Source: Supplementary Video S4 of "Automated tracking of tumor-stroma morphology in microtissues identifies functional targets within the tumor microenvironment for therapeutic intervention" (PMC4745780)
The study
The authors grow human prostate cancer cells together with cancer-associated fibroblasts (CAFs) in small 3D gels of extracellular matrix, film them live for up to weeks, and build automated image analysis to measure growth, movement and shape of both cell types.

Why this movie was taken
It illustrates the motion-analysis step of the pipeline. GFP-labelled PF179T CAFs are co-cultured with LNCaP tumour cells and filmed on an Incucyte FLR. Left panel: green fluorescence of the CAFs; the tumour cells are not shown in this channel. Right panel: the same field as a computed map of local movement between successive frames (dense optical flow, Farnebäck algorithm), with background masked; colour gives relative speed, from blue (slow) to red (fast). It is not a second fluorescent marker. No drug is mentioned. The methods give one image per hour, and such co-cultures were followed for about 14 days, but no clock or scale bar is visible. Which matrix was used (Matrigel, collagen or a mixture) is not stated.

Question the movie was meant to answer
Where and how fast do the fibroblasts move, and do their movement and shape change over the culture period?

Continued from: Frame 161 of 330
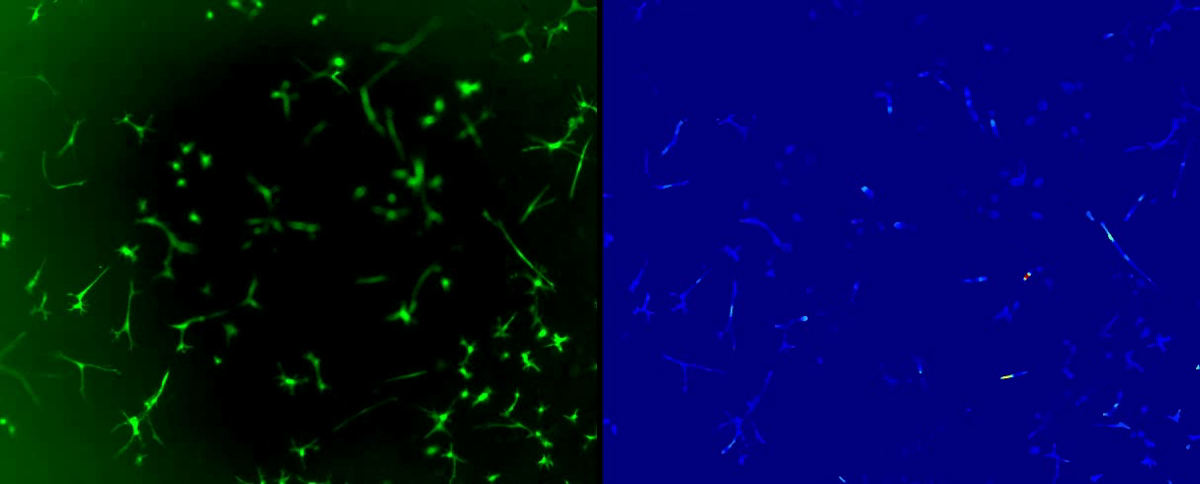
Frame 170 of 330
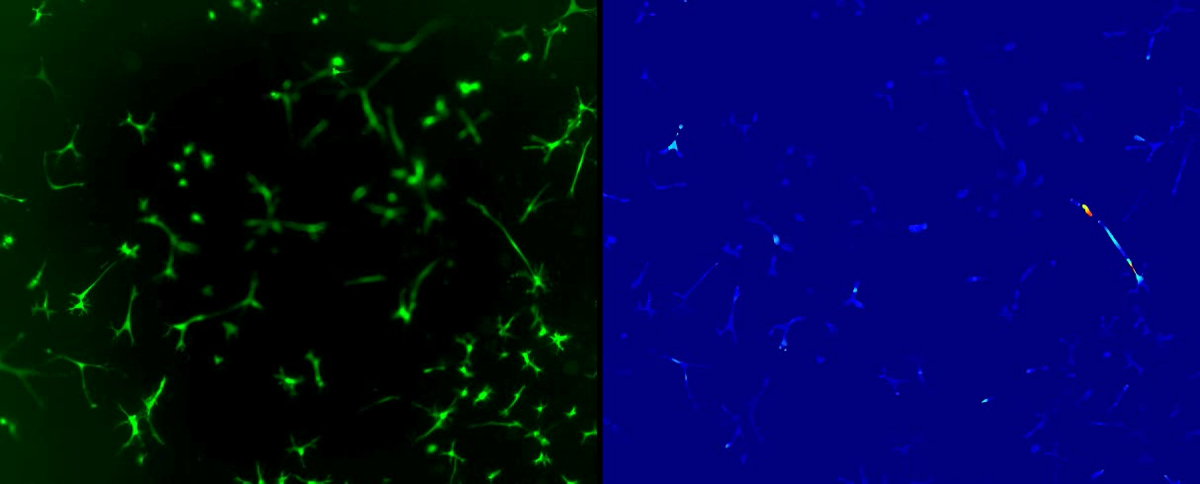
The travelling fibroblast at upper left is strengthening its branches, probably trading one-way movement for several anchor points. Its lower inward side arm, faint at frames 158-160 and barely visible at 163, is a distinct short arm by 165-167 and bright by 168; by 170 the cell is clearly three-armed with a triangular centre, while its other lower arm frays into fine tips. That arm now appears to meet the bent cell below, although overlap in depth could mimic contact. Probably fresh adhesions on the side arm bear myosin pull and draw the body towards the junction.

The long spindle at right extends its outer tip upward and outward while its lower end meets a small star-shaped cell. The companion phase-contrast recording of this culture shows a small LNCaP cluster at that meeting point, so the spindle probably anchors against tumour cells. The motion maximum returns to this spindle at 165, 169 and 170, supporting sustained extension rather than a flicker. Another fibroblast pushes a thin process in from the left edge.

Most other cells keep their arms and positions. The widespread signal at 163-164 follows a small focus change and return, not collective acceleration.

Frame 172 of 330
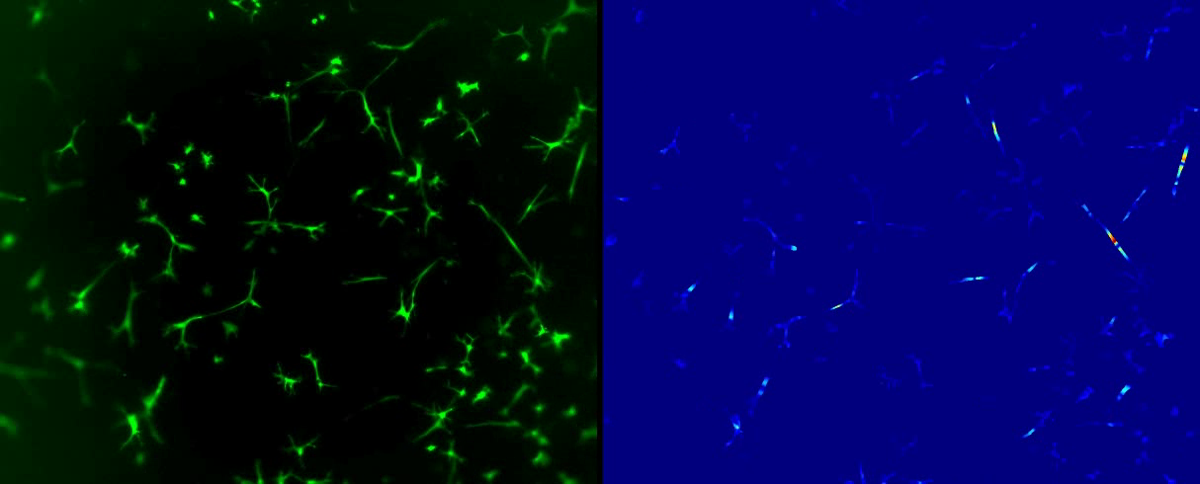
Over these two frames, about two hours, the fibroblasts mostly hold their arms and positions, so their adhesions are probably still balancing actomyosin pull. What changes is the depth being sampled: nearly all cells blur at 171, and at 172 the central cells sharpen while those along the left edge stay hazy. Several cells around the centre that looked thick or blunt at 170 now show slender, branched arms, including the central star and a small star right of centre. The arched cell's inner arm is sharpest at 171, when its body is blurred, so this one fibroblast probably spans several levels of the gel.

The travelling cell at upper left keeps its three arms, supporting a real side branch. The bent cell below it is now much hazier, suggesting different depths and weakening the proposed contact.

The long spindle at right shows no clear further extension; its motion peak here, like that on other slender cells, follows refocusing and is not evidence of acceleration.

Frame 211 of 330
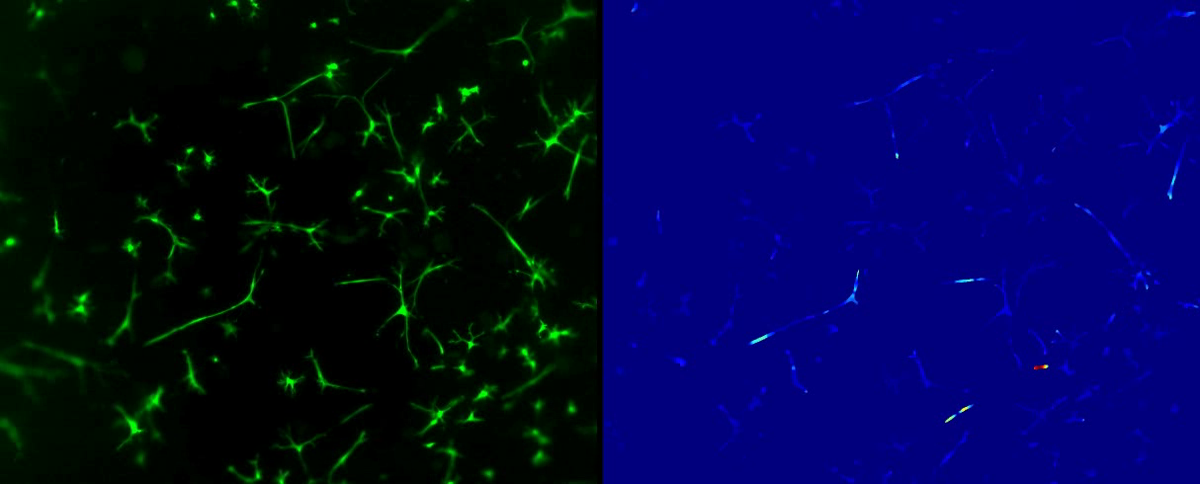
The fibroblasts are moving more selectively now: a few migrate or break old links while most stay anchored. The travelling cell at upper left loses its three-armed form by frame 179, becomes a compact body trailing a thin process by 185, and overlaps the bent cell at 191-199. It was sharp there while the bent cell was hazy, so it probably passed at another depth. By 205-211 it is a small spindle beyond that cell. Its side branch was therefore a passing phase.

The bent cell itself is intact through 204, then gone at 205, although it had stayed visible through every earlier focus change. Loss of all its GFP in one step suggests membrane rupture and death; whether the passing cell contributed is unknown.

The bridged pair left of centre separates. The lower partner lengthens downward by 185, the upper cell's arm extends past the junction by 191-198, and by 211 the partner is a detached spindle while that arm runs straight and long. Probably weak cell-cell attachments yielded as each cell pulled on its own matrix adhesions.

Elsewhere, the star right of centre and the branched cell near the top lengthen downward arms. Near the bottom, a thin segment slides along one line and back between 192 and 202, most simply a tilted process crossed by a drifting focal plane, so the map's peaks there are not migration.

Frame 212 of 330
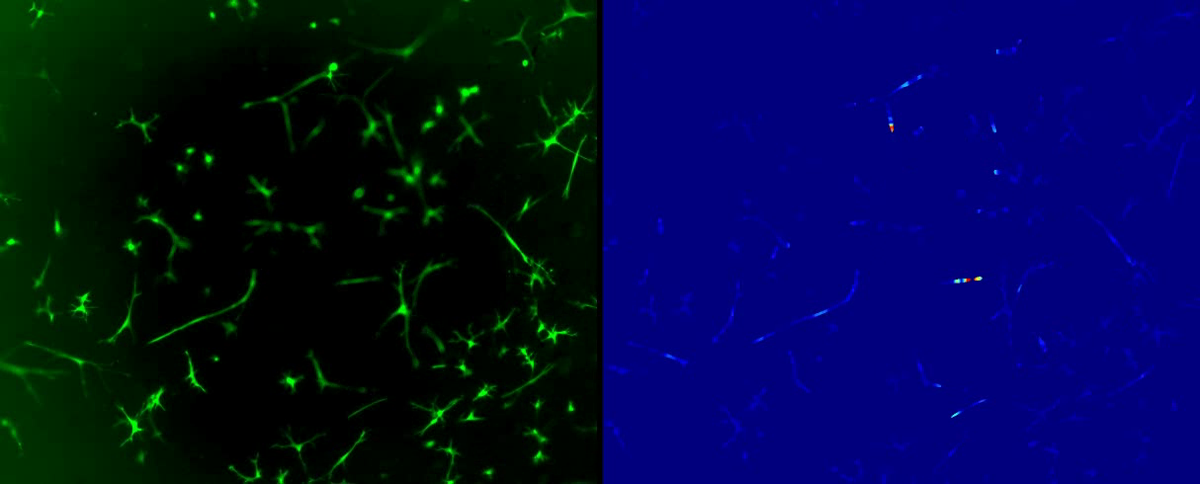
The fibroblasts keep their arms and arrangement over this single step, so adhesion and actomyosin pull probably remain balanced. Cells on the two sides shift inward by only about a tenth of a rounded cell's width, consistent with slight gel compaction. What mainly changes is the depth sampled. Cells along the left edge and at lower right sharpen while central ones blur, the reverse of frame 109, so fibroblasts in the centre probably sit at a different level, perhaps because the gel is curved or tilted. The background also jumps, as at 161, probably because the culture was fed, and replacing the plate could account for the new focus.

The new focus exposes fine structure: the pair at lower left bristles with thin spikes, a hazy neighbour resolves into a small star, and a cell at the left edge shows branches. These processes were probably already there. Likewise, the long-armed cell left of centre seems to lose its spur and thin upper process, but this is more likely defocus than retraction. Its former partner below remains a separate spindle, supporting their detachment.

The motion peaks, on the Y-shaped cell's fading downward arm and a blurred straight spindle near the centre, are therefore weak evidence of movement.

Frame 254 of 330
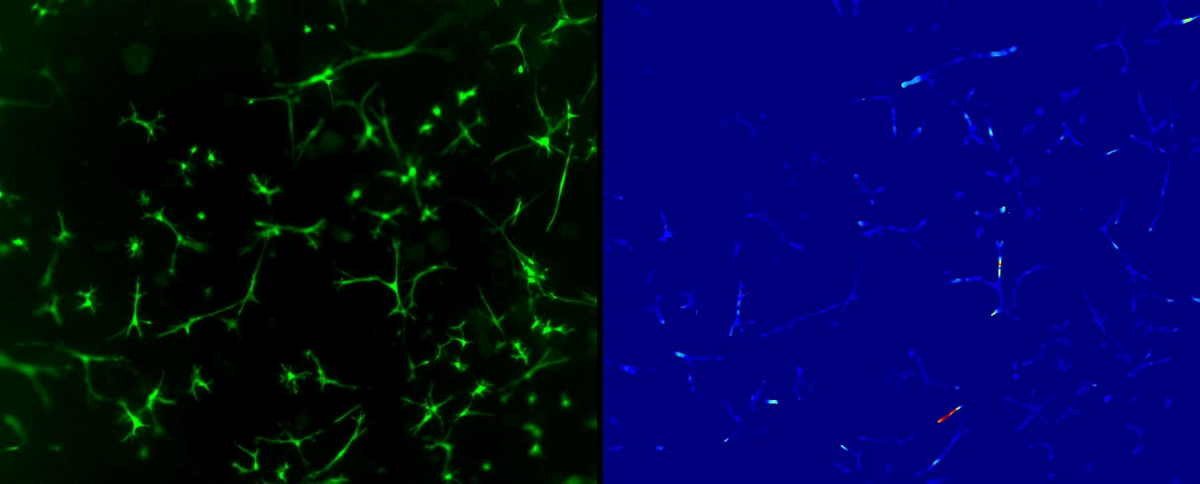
The fibroblasts are joining into longer apparent chains over about 42 hours, mainly by extending arms while most bodies stay anchored. The straight spindle near the centre keeps its outer end in place, while its inner end and a short side arm of the Y-shaped cell close the gap and form a continuous link by about frame 231. Between 233 and 240 the Y-shaped cell's bright centre then moves up to the level of this link, two to three rounded-cell widths, leaving a thinner process below. Probably the new anchorage holds while myosin pulls the body toward it. The spindle's motion signal from 212 to 233 partly reflects blurring and refocusing. Left of centre, the long-armed cell's upper process is clear again by 226 and reaches the horizontal pair by 240-254, which supports the earlier focus reading. Near the top, the forked cell and the long spindle become aligned end to end.

Overlap in depth could mimic some contacts. Near the bottom, the segment under the map's recurring maximum is long at 226-240 and short at 247-254, again as expected for a tilted process moving through focus rather than growing. The former traveller at left sprouts several arms by 233, then keeps one dominant upward arm by 254. Compact cells nearby remain in place, so motility stays uneven.

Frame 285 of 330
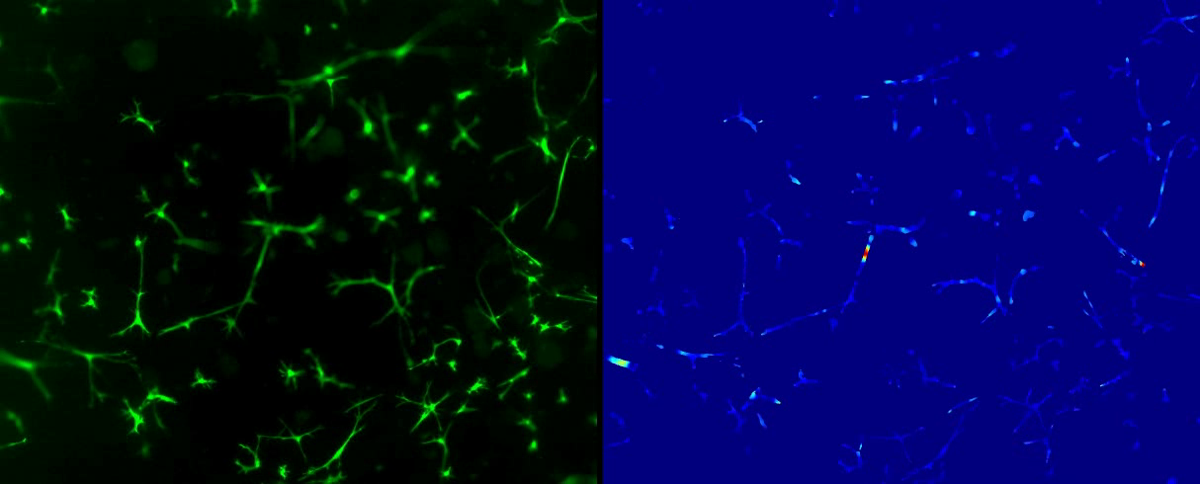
The fibroblasts are turning over arms unevenly as some contacts hold, others are given up, and a few cells are lost. Right of centre, the Y-shaped cell shortens its upward arm by about a third by frame 264; it then dims but persists as a short arm to 285, while the sideways arms hold. Probably its outer adhesions failed under actomyosin pull and retraction stopped at firmer ones. By contrast, the spindle at left lengthens upward to the site of a compact neighbour, and the link between the long-armed cell and the horizontal pair persists. Its motion peaks without clear displacement probably reflect brightness change along a straight process.

At upper right, a small branched cell condenses into bright bits from 266 and is gone by about 280, although adjacent cells stay sharp; a small cell at upper left of centre fades to a ghost in one step at about 267. Both suggest death rather than defocus.

The bright cluster at the lower end of the long spindle opens into beaded strands by 280-285. This looks like fragmentation, but the companion phase-contrast recording of this culture shows a growing LNCaP organoid exactly there, so the fibroblast is probably stretched thin over its surface.

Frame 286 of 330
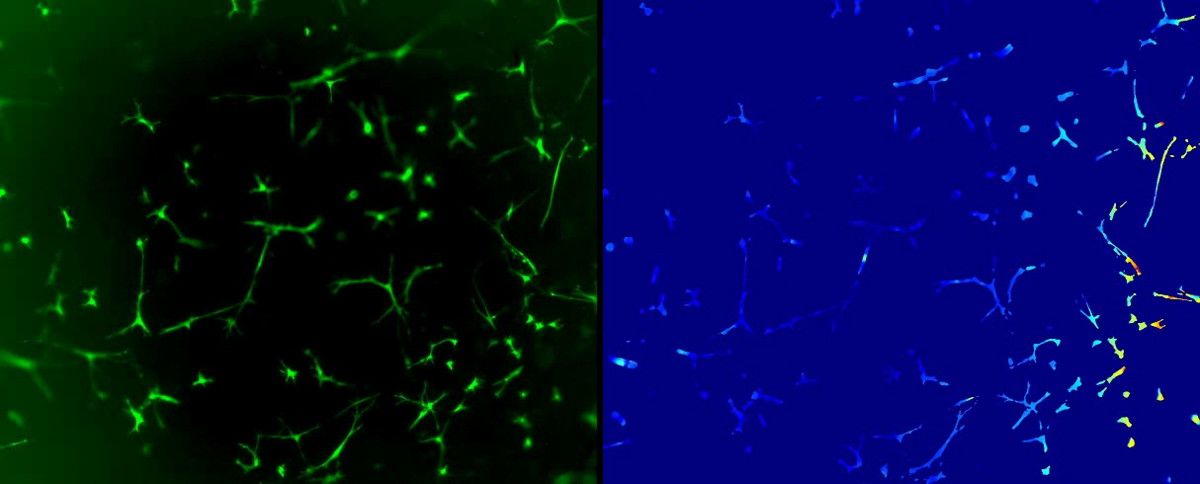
The gel carrying the fibroblasts converges abruptly over this single step. Right-hand cells move inward together by about half a rounded cell's width, while left-hand cells move inward the opposite way by about an eighth and the centre shifts little. The long spindle near the right edge, branched cells above it and compact cells at lower right all shift without matching changes in shape, and the motion map grades smoothly from slow on the left to fast on the right. Migrating cells would differ in direction and speed, and a stage shift would move every cell equally. In the companion phase-contrast recording of this culture, unlabelled LNCaP cells and debris show the same gradient, so the matrix itself is deforming, most on the right.

In other fibroblast-populated collagen matrices, compaction depends on the actin cytoskeleton (PMC6650198), so fibroblast tension is a likely source of the pull. The trigger may be external: the background jumps at this step, as it did at 48 when a weaker right-sided shift occurred, probably because the plate was handled and fed. Handling could loosen a gel already under tension; this remains a guess.

At left, the dim cells' fading and the bent cell's shortened hazy arm accompany the brighter background, so they are weak evidence of retraction.

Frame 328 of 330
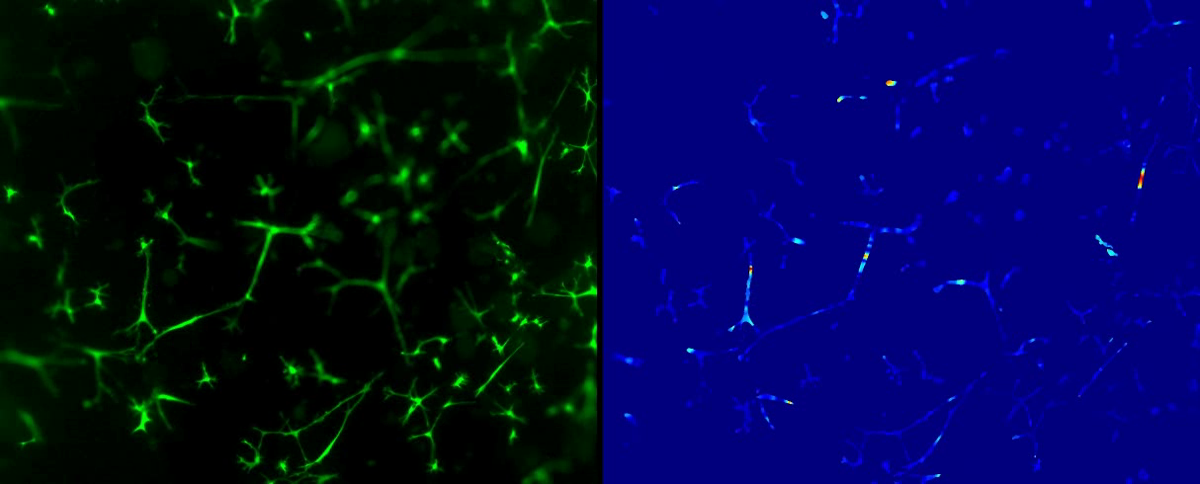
The fibroblasts continue choosing among competing arms, remaking their shape with little net travel. The former traveller at left lengthens and sprouts spikes by frames 300-307, extends one long, curved arm between 314 and 321, then draws back its lower arm by 328. The star at upper left reaches outward until 321, but by 328 has lost that arm and kept an upper one. Probably arms with stronger adhesions hold while actomyosin retracts the others. The Y-shaped cell regrows its upward arm by 300-314 and its lower arm reaches the small cells below by about 300. The long-armed cell's outer tip meets its left-hand neighbours by about 321-328, and the chain near the top extends toward the right-hand branched cell, though depth may mimic contact.

Near the top right, a compact cell drops to a faint ghost at about 296 while neighbours stay bright, suggesting membrane rupture. By contrast, the fibroblast at right that becomes bright specks by 314 lies along an LNCaP organoid in the companion phase-contrast recording, so it is probably draped over tumour cells, although partial fragmentation is possible.

Right-hand cells keep moving inward in shrinking steps after 286 and do not return, which supports lasting gel deformation. The faint round bodies, already visible much earlier, coincide with LNCaP organoids and have enlarged.

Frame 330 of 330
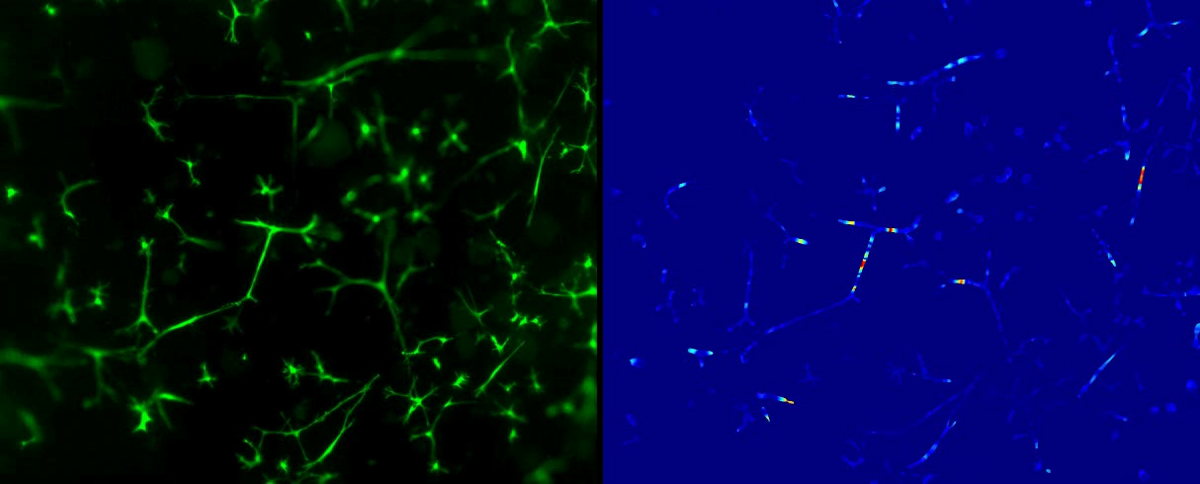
Over these last two frames, about two hours, the fibroblasts hold their arms and positions, so adhesion and actomyosin pull probably stay balanced across the culture. The link between the long-armed cell and the horizontal pair, the Y-shaped cell and its lower arm, and the branched group at the bottom all persist. The string of specks at right is unchanged too; because an LNCaP organoid lies beneath it in the companion phase-contrast recording, it more likely outlines a fibroblast spread on tumour cells than a dead remnant.

The motion peaks sit in short bands along the straight process of the long-armed cell, the horizontal pair and the spindle at right, none of which visibly moves. Real transport would shift a junction or tip; here slight sharpening at 330 and tracking ambiguity along smooth processes are likelier causes.

If imaging was hourly throughout, nearly 14 days have turned rounded cells into a branched, mostly anchored population. Most of the shape change came early: about 90% of outlines are near-circular at the start and about a quarter by frame 71, much as now. The relative map cannot show whether absolute speed rose or fell, nor can this channel alone reveal how LNCaP cells influenced it.

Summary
Fibroblasts in this culture grip the gel, extend arms and withdraw those that fail to hold, probably balancing actin-driven extension and integrin adhesion against myosin pull. If imaging was hourly, frame numbers approximate hours. The companion phase-contrast recording of the same field identifies the matrix as a Matrigel/collagen mixture. Nearly all cells begin rounded. First protrusions appear at frames 9-12 and are often reversed at 17-18; more arms persist from about 28-37. About 90% of outlines are near-circular at the start and about a quarter by frame 71. Arm turnover then continues around mostly anchored bodies. A few cells travel: one at upper left becomes a spindle at 110-116, branches from about 148, compacts by 185 and lies beyond the bent cell by 205-211. Links form and break, as with the pair left of centre that separates between 185 and 211; longer chains appear by 231-254 and several remain at 330. The gel converges in steps, most strongly at 286. At least seven cells are lost (106, 121, 142-144, 205, 267, 266-280, 296).

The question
The movie answers this partly. Shape change is clear and mostly early. Movement is mostly local, at arms and tips, with travel in a minority (110-116, 185-211, 233-240) and no region of sustained migration. Some displacement is gel-borne (1-17, 48, 116, 286). The colour map cannot give speed: it is relative, appears rescaled by outliers, and responds to refocusing (109, 171), tilted processes (192-202) and ambiguity along smooth processes (330). Measured directly from the fluorescence after removing smooth drift, typical local displacement over four frames stays at about a tenth of a rounded cell's width throughout, slightly less late than early, so no general acceleration is evident. There is no scale, clock or fibroblast-only control, so any LNCaP effect is untested.

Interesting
1. Inward steps at 48, 116 and 286 coincide with abrupt background jumps, probably feedings; at 286 unlabelled LNCaP cells move with the fibroblasts and the right side does not return. Handling may loosen a gel under fibroblast tension. Confidence is high that the matrix moves, low for the cause. Embedded beads, with and without blebbistatin and sham handling, would test this.

2. At right, the long fibroblast's lower end lies against an LNCaP cluster from about 144. As the organoid grows, GFP opens into strands and specks over it (264-330). This resembles wrapping rather than death; in related cultures of the same CAFs, they surround organoids (PMC4668034). Confidence is moderate. Confocal stacks with a membrane marker and a viability dye would separate wrapping from fragmentation.

3. Several fibroblasts lose their GFP within one or a few frames while neighbours stay bright, some leaving a dim ghost (106, 121, 205, 267, 296); another breaks up over 266-280. Abrupt loss suggests membrane rupture rather than slow shrinkage. Confidence is moderate for death, low for mechanism. A membrane-integrity dye with a live caspase reporter would test it.

